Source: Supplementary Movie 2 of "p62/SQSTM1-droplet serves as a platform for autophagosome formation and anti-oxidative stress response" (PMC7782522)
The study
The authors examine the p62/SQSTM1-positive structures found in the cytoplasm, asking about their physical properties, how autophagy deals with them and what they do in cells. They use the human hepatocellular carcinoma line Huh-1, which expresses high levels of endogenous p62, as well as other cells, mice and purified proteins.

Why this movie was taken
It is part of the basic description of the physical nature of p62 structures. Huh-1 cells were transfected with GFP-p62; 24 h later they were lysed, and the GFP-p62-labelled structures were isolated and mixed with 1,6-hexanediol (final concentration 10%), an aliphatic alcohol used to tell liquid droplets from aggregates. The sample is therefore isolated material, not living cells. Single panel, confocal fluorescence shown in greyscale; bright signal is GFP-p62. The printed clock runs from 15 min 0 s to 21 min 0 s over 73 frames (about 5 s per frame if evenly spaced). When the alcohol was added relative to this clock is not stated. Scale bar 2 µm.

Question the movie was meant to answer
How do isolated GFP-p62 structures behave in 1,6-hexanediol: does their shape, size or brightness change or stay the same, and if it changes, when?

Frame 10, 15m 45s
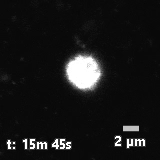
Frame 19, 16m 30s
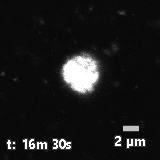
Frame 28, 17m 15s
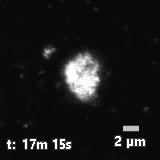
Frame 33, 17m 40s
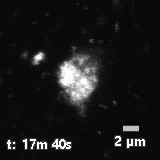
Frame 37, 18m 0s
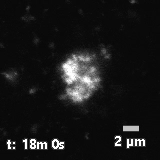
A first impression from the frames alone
Slow one-sided loosening inside the body, with the margin around the thin sector kept. Seen: the first unsaturated patch (15m 45s) lies inside one sector. It stays there, deepens, and by about 16m 50s to 17m 20s is a dim pocket still bordered by a brighter margin, while the opposite side stays saturated. Thinning takes about 2 min to involve most of a body 4-5 µm across. Known: a small alcohol diffuses across a few micrometres in well under a second, so slow entry into the body is an unlikely limit unless mixing was slow in the chamber. Inference: the rate is probably set by failure of p62 contacts in a region that was already less cross-linked, or by a client-rich or membrane-containing domain. A simple droplet dissolving from its surface would lose its margin first. This suggests a pre-existing internal domain that a saturated image hides.

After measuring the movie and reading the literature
P62 body dims inside, one side first
In the one movie available, an isolated p62 body treated with an alcohol visibly dims on one side, starting inside its outline, roughly a minute before the other sides, while it swells by about a quarter; why that side comes first is not tested.

What cannot be tested comes first. The pixels start fully clipped, there is one movie, and no z-stack or tracer, so the cause of the one-sided dimming is open.

The dimming itself is real in this body. Nine unchanged frames are followed at 15m45s by a low patch about 1 µm inside the upper right edge. In 17 of 17 frames to frame 26 the largest low patch is in that sector, and it grows several-fold. The sector order holds under three ways of aligning the body: upper right first, the lower quadrants about 45-65 s later, upper left last.

The kept margin is only partly confirmed. At onset the rim exceeds the pocket by 18-23 grey levels in the upper right against 1-4 elsewhere. From frame 20 the rest of the body shows similar or larger contrasts, and the quadrant profile has no rim in frames 23-25. In the interval the first reader stressed, the margin is mostly the general mottling of the body.

The first reading missed a swelling of about 24% in section area before break-up. The upper edge stays put and the lower edge moves out. The source paper says only that structures dispersed within 5 min, but its Fig. 1b shows another body dimming inside behind a bright rim all round, then breaking into a net. Interior dimming is therefore seen in 2 of 2 treated bodies shown, one-sidedness in 1 of 2.

I infer a gel network that swells and loosens through its volume. This fits known filament meshworks with a denser boundary and known swelling before dissolution, but the mechanism was not tested here.

For the choice of side, three readings remain. An external gradient or flow fits because swelling, drift and debris share one axis. Uncovering of an older brightness or thickness difference by clipping also remains: where the quadrants can be compared unclipped, the thin one does not fade at a rate different from the two lower ones, and I withdraw my earlier argument to the contrary. A weakly cross-linked domain, the first reader's suggestion, is possible but has least support: the second body was not one-sided, and the one unsaturated body in Movie 3 was even in GFP-p62, which does not test cross-linking. Fast diffusion of a small alcohol (established) does not exclude slow mixing in the chamber.

This is a modest new case of known gel behaviour. Unsaturated z-stacks of many bodies in one field, with a tracer in the alcohol, would decide.

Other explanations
What set the side (shares are judgement; rivals overlap):
1. External gradient or flow, about 35%. For: swelling, drift (centroid 83,71 to 72,84 at frame 40) and far debris (SW 18.4 vs NE 10.5, frames 38-46) lie on the same axis, away from the thin side; mixing not described as timed. Against: first patch is about 1 µm inside, not at the face; debris may be only a consequence; no flow was tracked.
2. Clipping uncovers an earlier brightness or thickness difference (including tilt or focus) under near-uniform fading, about 30%. This came out stronger than I first reported. Test: log-ratio slopes of quadrants where both are mostly unclipped. NE against SW: -0.17/min [-0.45, 0.08]; NE against SE: -0.15 [-0.42, 0.11]; not different from zero in 3 of 3 registrations. Only SW/NW (-0.66 [-0.76, -0.57]) and SE/NW in the fixed lab frame differ, with 6 frames, and the window is too short in the other two registrations. My earlier claim that NE slows as the others speed up mixed clipped with unclipped windows and is withdrawn. Against: the late swelling, texture and fragmentation are real structural changes, but they do not explain the early side.
3. Pre-existing less cross-linked or client-rich sector, about 12%. For: fixed sector. Against: the other treated body is not one-sided; the single unsaturated body before bleach (Movie 3, living cell, about 2 µm) is even, octants 198-217, CV 0.073, with the bleached spot detected at 0.335. That tests GFP density, not cross-linking.
4. Trapped membrane in the sector, about 5%: vesicles in hepatocyte p62-gels by IEM, but 0.2% Triton X-100 was used.
5. Bleaching, <3%: does not fit nine flat frames and one-sidedness. Remainder: chance unevenness.

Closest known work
Nearest opened: PMC7782522 (source), Fig. 1b: same treatment and material, interior dims with a rim kept, all round. Left as new: only the one-sided order and the swelling in one body.
PMC6978347 (opened): p62 bodies are filament meshworks with a denser boundary of about 60 nm; candidate for a rim, no alcohol, no time course.
PMC11733949 (opened): polymer condensates swell, then dissolve with salt depending on cross-linking; same sequence, different material and bulk volume readout.
PMC9908939 (opened): fast composition changes create polymer-poor pockets inside condensates; droplets, not p62 gels.
PMC13270050 (opened, no hit for hexanediol): abstract says p62 bodies shift from fluid to gel-like.
PMC10275875 (abstract only): vacuoles in DNA droplets under enzymatic cutting. PMC12084347 (abstract only): hexanediol acting on FUS.
Seven searches found no paper describing one-sided interior loosening of p62 bodies in hexanediol.

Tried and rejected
Withdrawn: out-of-step fading as evidence against a uniform fade; the matched unclipped test leaves NE compatible with uniform fading against SW and SE in 3 of 3 registrations. Withdrawn: a margin specific to the thin sector after frame 20. Rejected: duplicate frames; bleaching. Checked: onset is not created by centroid registration. Movies 1 and 4 viewed only; no hexanediol, nothing comparable. Flow could not be tracked from small particles at 5 s spacing (by eye, no tracking run).

